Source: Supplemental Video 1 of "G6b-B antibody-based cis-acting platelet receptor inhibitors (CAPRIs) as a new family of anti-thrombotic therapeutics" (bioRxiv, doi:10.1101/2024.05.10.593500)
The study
The authors build bispecific single-chain antibody fragments that bind the platelet co-inhibitory receptor G6B together with an activating receptor, either the collagen receptor GPVI or the Fc receptor CD32A. They test what these do to platelet behaviour in suspension and under flow.

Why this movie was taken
It is the condition with no antibody fragment added, for comparison with treated samples. Whole blood from a healthy human donor, anticoagulated with hirudin, is perfused through a flow chamber coated with collagen (200 µg/ml) at an arterial shear rate of 1,500 per second for 5 min at 37°C. Imaging is label-free differential interference contrast (DIC), greyscale, one panel; no fluorescent marker. The surface carries collagen fibrils. There are 31 frames, roughly 10 s apart if evenly spaced over the run. A clock is at top left, scale bar 20 µm at bottom right; the 'videocandy.com' text is a software watermark. Flow direction is not stated.

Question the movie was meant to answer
How do platelets in untreated flowing blood behave on a collagen-coated surface over the perfusion period?

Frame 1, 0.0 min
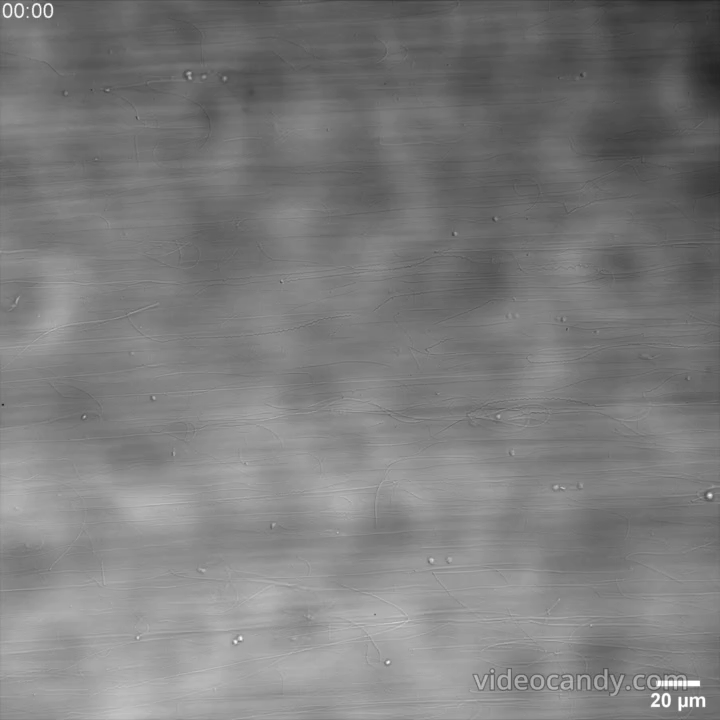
In this chamber, blood meets a surface that mimics an injured artery wall, where exposed collagen recruits platelets. From other work, at about 1,500 per second plasma von Willebrand factor binds collagen and captures fast-moving platelets through GPIb. The slowed platelets then engage collagen through GPVI and integrin α2β1. GPVI signals through Syk and PLCγ2 to raise calcium, release ADP and thromboxane, and activate integrin αIIbβ3, which holds platelets to one another. G6B normally restrains this ITAM signalling through SHP1 and SHP2. Hirudin blocks thrombin, so growth should depend mainly on collagen, ADP and thromboxane, with little fibrin, while calcium and magnesium stay available for adhesion. With no antibody fragment added, the run sets the baseline for capture, activation and aggregation.

At the start, the collagen is almost entirely unoccupied: long, thin fibrils, many lying roughly parallel, are still bare. Scattered round bodies about 2–3 µm across, singly or in small groups and some on or beside fibrils, are probably the first platelets, though one frame cannot separate firm adhesion from brief tethering. No thrombus has formed. The streaks parallel to most fibrils probably come from blood cells moving during the exposure, suggesting that flow runs along this axis.

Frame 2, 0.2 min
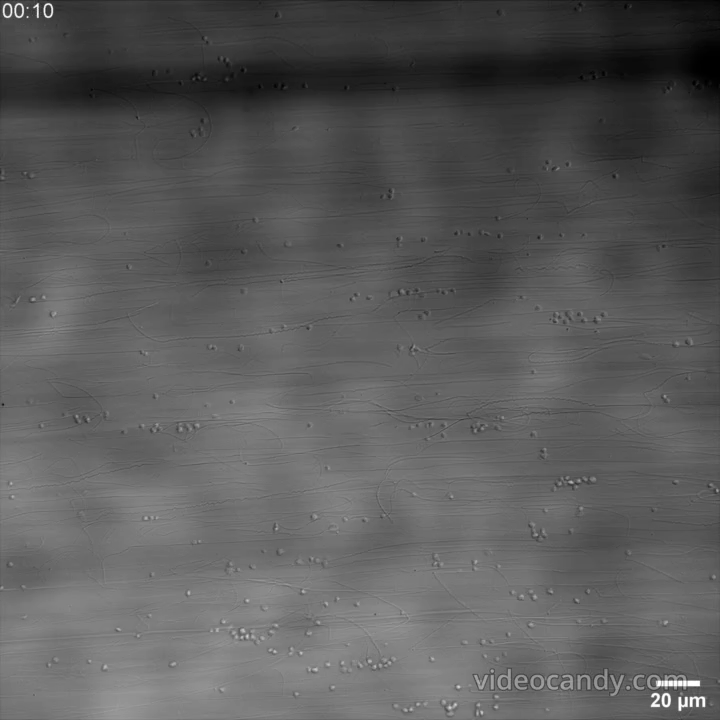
Platelet capture is now under way: within ten seconds, adherent platelets rise from a few dozen to probably a couple of hundred. At this shear, so fast a start fits GPIb catching von Willebrand factor on collagen, with GPVI and α2β1 then making the hold firmer, though the receptors themselves are not visible here.

The platelets settle unevenly. Many form short rows along the presumed flow axis or clusters of about five to fifteen, while long stretches of fibril stay bare. Several clusters lie where one or two platelets sat earlier, and others beside looped or branching fibrils. Early arrivals, or unusually adhesive collagen, therefore probably promote further capture nearby, perhaps helped by released ADP and thromboxane. Not every earlier body can be matched, so some may have been only transiently tethered.

Most platelets remain separate and rounded, even within clusters. This is mainly adhesion, with small groups that may seed aggregates but no compact thrombus yet.

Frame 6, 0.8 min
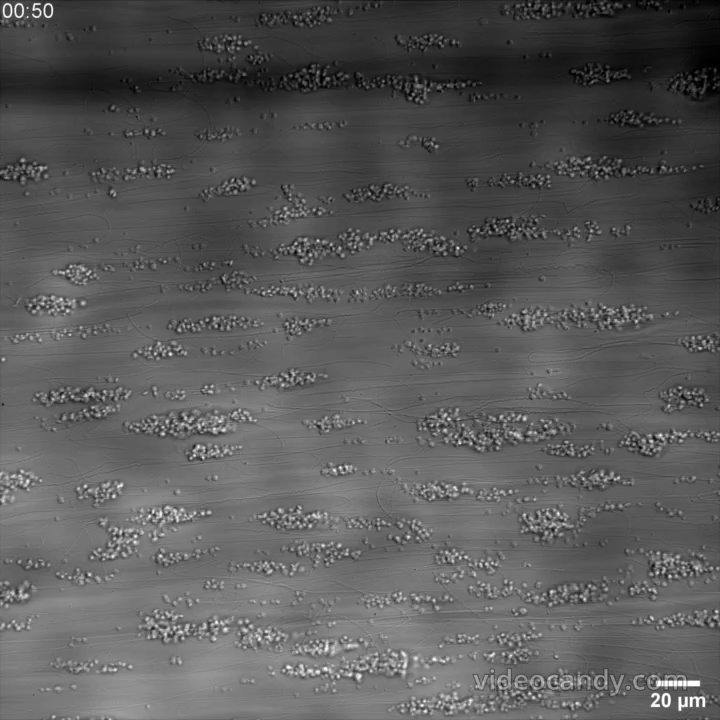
The platelets have moved from scattered adhesion to aggregation. Within 40 seconds, rows and small clusters have become dozens of dense aggregates, many 20–60 µm long, with the most obvious thickening after about 30 seconds. Several early clusters can be followed as they enlarge in place, while nearby fibrils stay largely bare, so platelets already held are now probably the main landing site. That fits released ADP and thromboxane activating αIIbβ3 on arriving platelets, with fibrinogen and von Willebrand factor bridging cells, though none of these molecules is visible.

Aggregates lengthen and merge along the presumed flow axis. Several have thin tails on the same side, probably downstream, where platelets may be caught in the slower wake. The larger ones now overlap in layers, yet most platelets remain round and distinct, suggesting loose packing and little contraction so far. Some looped fibrils remain nearly empty, so fibril shape alone, suggested earlier, does not explain where platelets gather.

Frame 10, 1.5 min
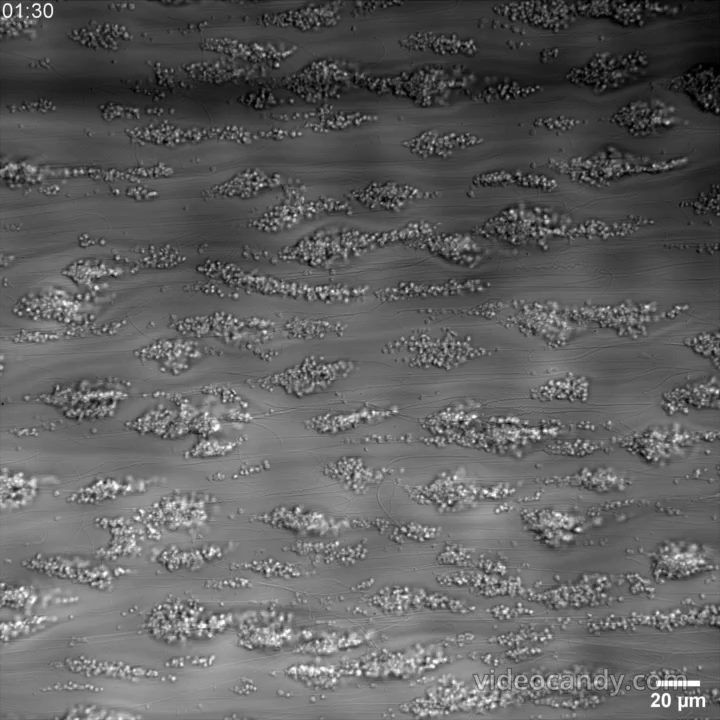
The platelets are now building upward: flat aggregates are becoming three-dimensional thrombi. Over 40 seconds many established aggregates broaden, and their upper platelets blur as they rise above the focal plane. Streaks of passing blood now bend around the larger mounds, so the thrombi are probably diverting local flow. Platelets landing on top lie beyond direct reach of the collagen, so growth there probably relies on GPIb catching von Willebrand factor, then αIIbβ3 bridging, sustained by ADP and thromboxane.

Neighbouring aggregates also join across the flow axis. One parallel pair becomes a single mass, and a platelet bridge links another pair. From about 70–80 seconds, blurred strings of platelets trail from some thrombi on the same side as the earlier tails, strengthening the case that this is downstream; they are probably loosely held above the surface.

New clusters still form on bare collagen, so recruitment continues there too. Many platelets remain distinct and rounded, with no clear whole-thrombus contraction or detachment.

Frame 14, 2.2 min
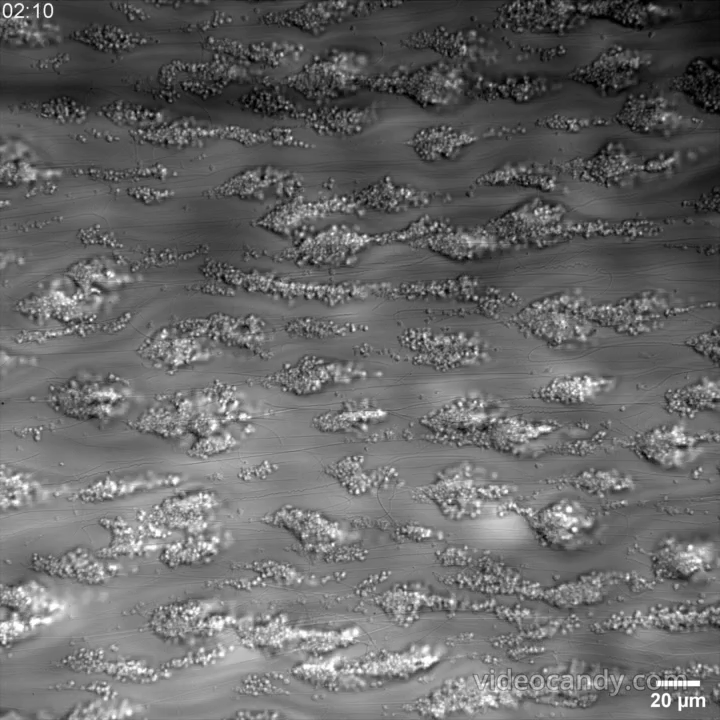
The thrombi are still growing, but many are now also tightening. One loose, patchy aggregate near the centre draws in its ragged edges and packs more closely, and an elongated one near the top shortens into a rounder mass. In another, single platelets become harder to tell apart. This fits platelet actomyosin pulling on αIIbβ3-fibrinogen links, driven by calcium and RhoA signalling, since hirudin should leave little thrombin or fibrin to help. Drag and gap-filling by new platelets could contribute.

The clearest case is a wedge-shaped thrombus that rounds up and rises out of focus within about 20 seconds. Its presumed upstream edge retreats about 5 µm, while a thin platelet strand still links it to its upstream neighbour. Its loose downstream string disappears, either drawn in or shed.

Elsewhere, neighbours keep merging, and some thin rows lose their link to larger thrombi. Platelets are therefore concentrating into fewer, taller masses, while much collagen between them stays bare.

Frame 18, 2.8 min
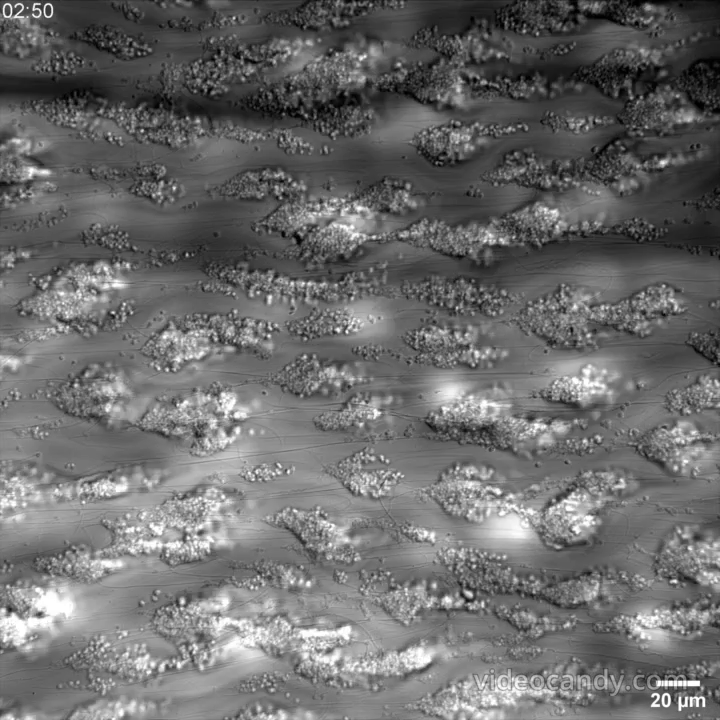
The thrombi are remodelling as they grow: platelets draw together locally, while weak links between masses give way. The long central platelet row shows this best. It began as two rows with a bare gap between them at 1.5 min, and only a sparse bridge had joined them since about 1.8 min. By 2.5 min that bridge thins to a few small platelets, and the upstream end of the downstream row now lies about 10 µm further downstream than at 1.5 min. The same row has fused with a small cluster beyond its far end and thickens into a spindle. Platelet contraction through αIIbβ3-linked actomyosin probably gathers each row toward its own centre, with drag helping to weaken the bridge, while fusion and new platelets add bulk.

Elsewhere, consolidation wins. The wedge-shaped thrombus that had rounded up now joins its downstream neighbour in one oblique mass, mostly after 2.5 min. A central V-shaped aggregate fills out, and a hole in a ring-like thrombus closes, so both capture and tightening probably contribute.

Tall thrombi gain more out-of-focus platelets on their downstream sides, consistent with sheltered growth, while one long downstream tail largely disappears, drawn in or shed. At 2.8 min a smooth body about 5–7 µm long lodges between two thrombi below the centre; it is larger than a platelet and is probably a first trapped red cell or leukocyte. Many fibrils remain bare and no large thrombus washes away, so the main masses stay anchored as their edges rearrange.

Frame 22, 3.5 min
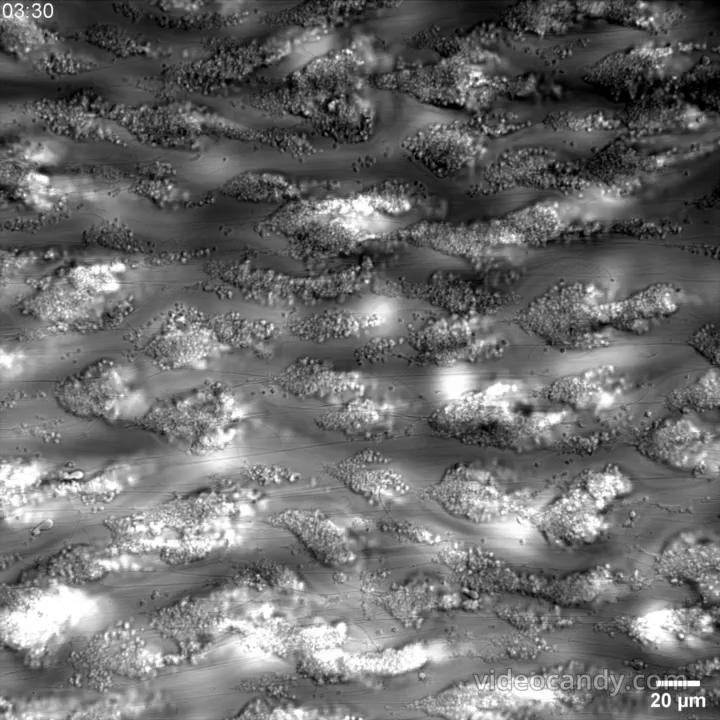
The thrombi are filling in and building upward while they continue to widen: platelet-covered area still rises, from a little over half the field at 2.8 min to about 60%, though part of that is platelets overhanging the collagen. A two-armed thrombus above the centre fills the gap between its arms, and the curved one lower down closes its groove into a solid lobe. A leaf-shaped thrombus below the centre loses its ragged edge and becomes smoother and slimmer, which favours actomyosin contraction over simple gap-filling there.

The dense upstream tip of the central spindle draws back further by about 3.2 min, yet small, loosely spaced platelets refill the gap behind it and by 3.5 min lightly link it to the upstream row again. Out-of-focus platelets also gather above it or in its wake. Capture therefore continues alongside tightening, presumably still through ADP, thromboxane and αIIbβ3.

The smooth body lodged since 2.8 min stays in place, and from 3.2 min two smooth, elongated cells about 10 µm long are held among the thrombi. A third, slender one touches a thrombus edge at 3.2 min and is gone ten seconds later, so holding can be brief. They are too large for single platelets and are probably leukocytes or tethered red cells. Fibrils between thrombi remain largely bare, and no major mass detaches.

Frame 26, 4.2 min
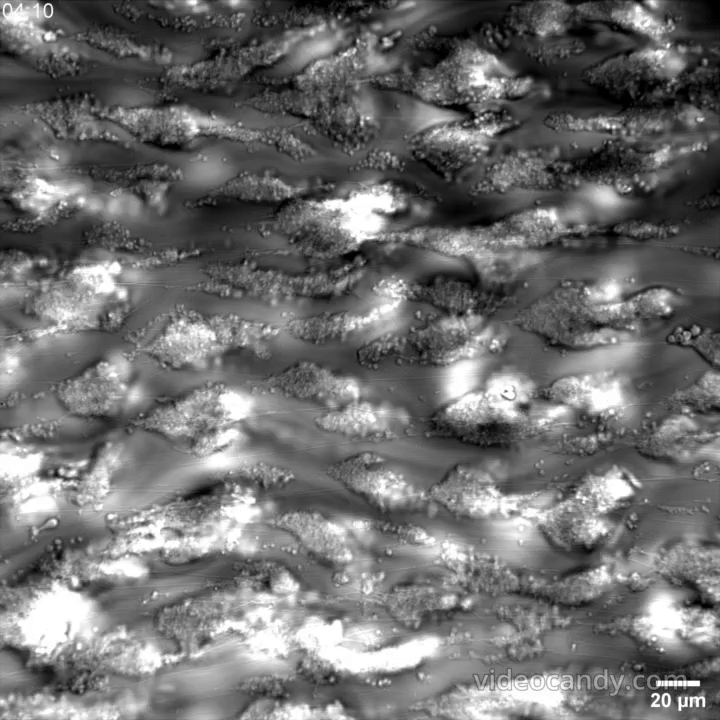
The thrombi are still consolidating and growing upward, while their main anchors on collagen hold. At the presumed downstream end of the left-hand thrombus holding a smooth elongated cell, the loose platelet tail bunches into a lobe across the flow, mostly by 3.8 min. Drag probably folds the tail while αIIbβ3-linked contraction gathers it, with new platelets adding bulk.

Near the centre, out-of-focus platelets become a distinct strand slanting from one row toward the central spindle, and a large thrombus above thickens its existing thin link to its downstream neighbour. Capture therefore continues at the edges. Platelets also look smoother across the field, but a small focus shift makes this weak evidence for tightening.

Larger cells keep lodging. A pair is held near the upper edge from 3.8 min; a cell reaches one thrombus's upstream tip at 3.8 min and within ten seconds a clump of about eight is packed there; and a ring-like cell sits on another thrombus by 4.0 min. They are probably red cells or leukocytes. Two others, beside a large upper thrombus at 3.8 min, are gone by 4.0, so some are held only briefly. An earlier elongated cell stays held by a narrow tail with its body to the presumed downstream side, as expected for a tethered cell under drag.

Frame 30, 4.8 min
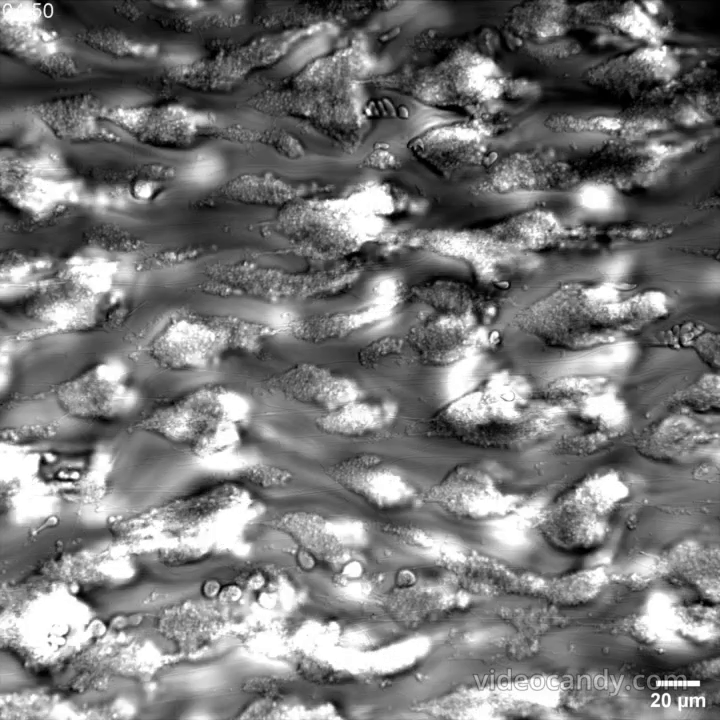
The maturing thrombi are now trapping larger blood cells, while their own footprints barely spread. Many smooth cells, mostly 7–8 µm across, collect among the platelets: one or two by 4.3 min, more by 4.5, and most by 4.8. A short stack just behind a large upper thrombus resembles a rouleau and favours red cells there; the rounder cells near the lower edge have mottled interiors and could be leukocytes. Under similar shear over collagen, leukocytes hardly adhered to control human thrombi during steady flow, and attachment was introduced by briefly stopping the pump (PMC10443630), so either red cells or a slowing of flow late in this run could explain the build-up, although blurred streaks persist between thrombi. Many cells sit on the presumed downstream sides or between masses, so sheltered, low-shear pockets are probably slowing and holding them, perhaps with weak adhesion to activated platelets. The group at one upstream tip also enlarges and packs into angular shapes, so wakes are not the only trap.

The platelets keep consolidating. A patchy row below the centre becomes a continuous strand, and two touching central lobes become smoother at their margins, fitting contraction plus continued gap-filling. The main masses stay anchored, and much of the collagen between them remains bare.

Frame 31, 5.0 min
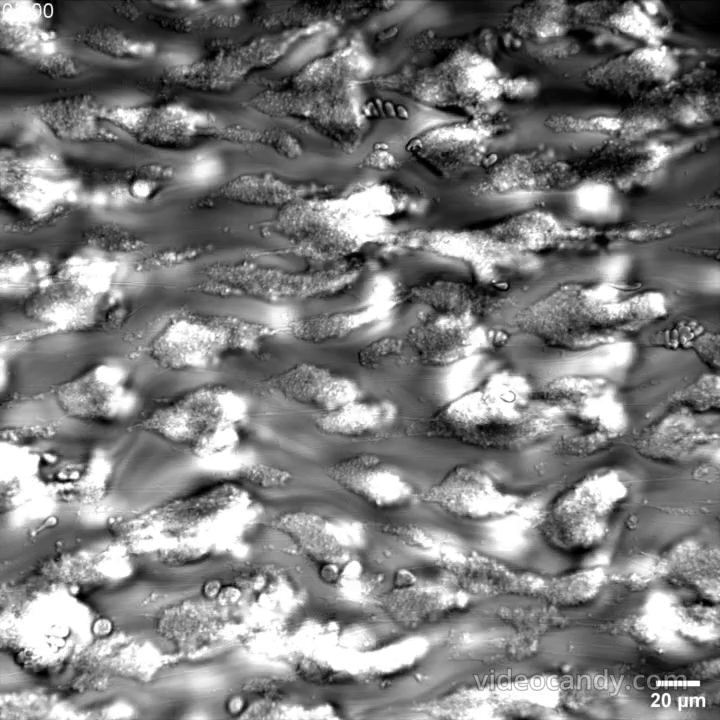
The platelet thrombi hold steady over these last ten seconds, while some of the larger cells caught among them turn over. Near the lower edge, at least two smooth cells leave, others shift by a cell width or so, one appears at a new site, and a rounded cell becomes, or is replaced by, a more angular one; two neighbours in the loose group stay where they were. Behind the paired central lobes, one cell disappears and a small cluster forms next to where it sat. Such quick but partial exchange favours loose trapping in slow pockets for the cells that move. The stack behind the upper thrombus, the packed upstream-tip group and the narrow-tailed tethered cell remain, so others are held better.

The platelet masses keep their outlines and anchors, as expected if αIIbβ3 links and contraction have stabilised them, though ten seconds cannot show that growth has stopped. Untreated platelets have thus gone from scattered adhesion to large, compact, multilayered thrombi, with bare collagen between them and no major mass seen to detach.

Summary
Collagen captures platelets from fast flow and activates them, and the held platelets then recruit others. From other work, GPIb–von Willebrand factor catches them, GPVI and α2β1 activate and anchor them, and ADP, thromboxane and αIIbβ3 sustain aggregation; G6B restrains GPVI signalling. None of these molecules is visible here.

At 0.0 min the fibrils were almost bare. By 0.2 min probably a couple of hundred platelets had adhered, singly or in small clusters. By 0.8 min they formed dozens of aggregates, many 20–60 µm long, stretched along the presumed flow axis and covering about 30% of the field. From about 1.5 min these rose out of focus as multilayered thrombi and merged with neighbours. From 2.2 min many also tightened, probably through actomyosin contraction, and by 2.8 min two loosely bridged rows had drawn apart into denser masses. Covered area kept rising to about 60% at 3.5 min; after that footprints changed little while platelets packed and built upward. Larger cells lodged from 2.8 min, mostly after 4.3 min. At 5.0 min the main thrombi remained anchored.

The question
Untreated platelets adhere within seconds, aggregate within a minute, and build large, compact, multilayered thrombi that stay attached through 5 min. The movie answers this clearly for the visible behaviour: 0.0 min shows nearly bare collagen, 0.2 min adhesion, 0.8 min aggregates, 1.5–2.8 min upward growth and merging, and 4.2–5.0 min consolidated thrombi. Edges and tails rearranged, but no major mass was seen to detach.

It answers only partly for amount and mechanism. Covered area is approximate, because overhanging platelets add to it and focus shifts after 3.5 min. Height is inferred from defocus, so thrombus volume is unknown, and receptor activity and calcium signals cannot be seen. This is one field from one donor, and without treated samples it cannot show what the antibody fragments change.

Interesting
1. Much collagen stays bare beside growing thrombi, including some looped fibrils. Held platelets may be better landing sites than collagen, or fibrils may differ in von Willebrand factor or GPVI binding. The pattern is clear, the cause uncertain. Test: label von Willebrand factor and collagen, then block ADP and thromboxane.

2. Thrombi tighten, and two rows that had bridged draw apart before sparse platelets refill the gap, despite hirudin. Contraction may therefore need little thrombin or fibrin. I am moderately confident, since drag, fusion with a neighbouring cluster and gap-filling could contribute. Test: track labelled platelets in three dimensions with and without blebbistatin or a Rho-kinase inhibitor, and stain for fibrin.

3. Larger cells gather late, many on presumed downstream sides; some leave or shift within ten seconds while a stack and a packed group persist. Slow pockets may trap red cells, and some of the mottled round cells may be leukocytes. In other work at similar shear, leukocytes hardly adhered to control thrombi during steady flow, and attachment was introduced by a brief pump stop (PMC10443630), so flow may have slowed near the end. Late accumulation is clear, but identity and cause are uncertain. Test: label glycophorin A and CD45, monitor pump flow, and map local velocity with beads.

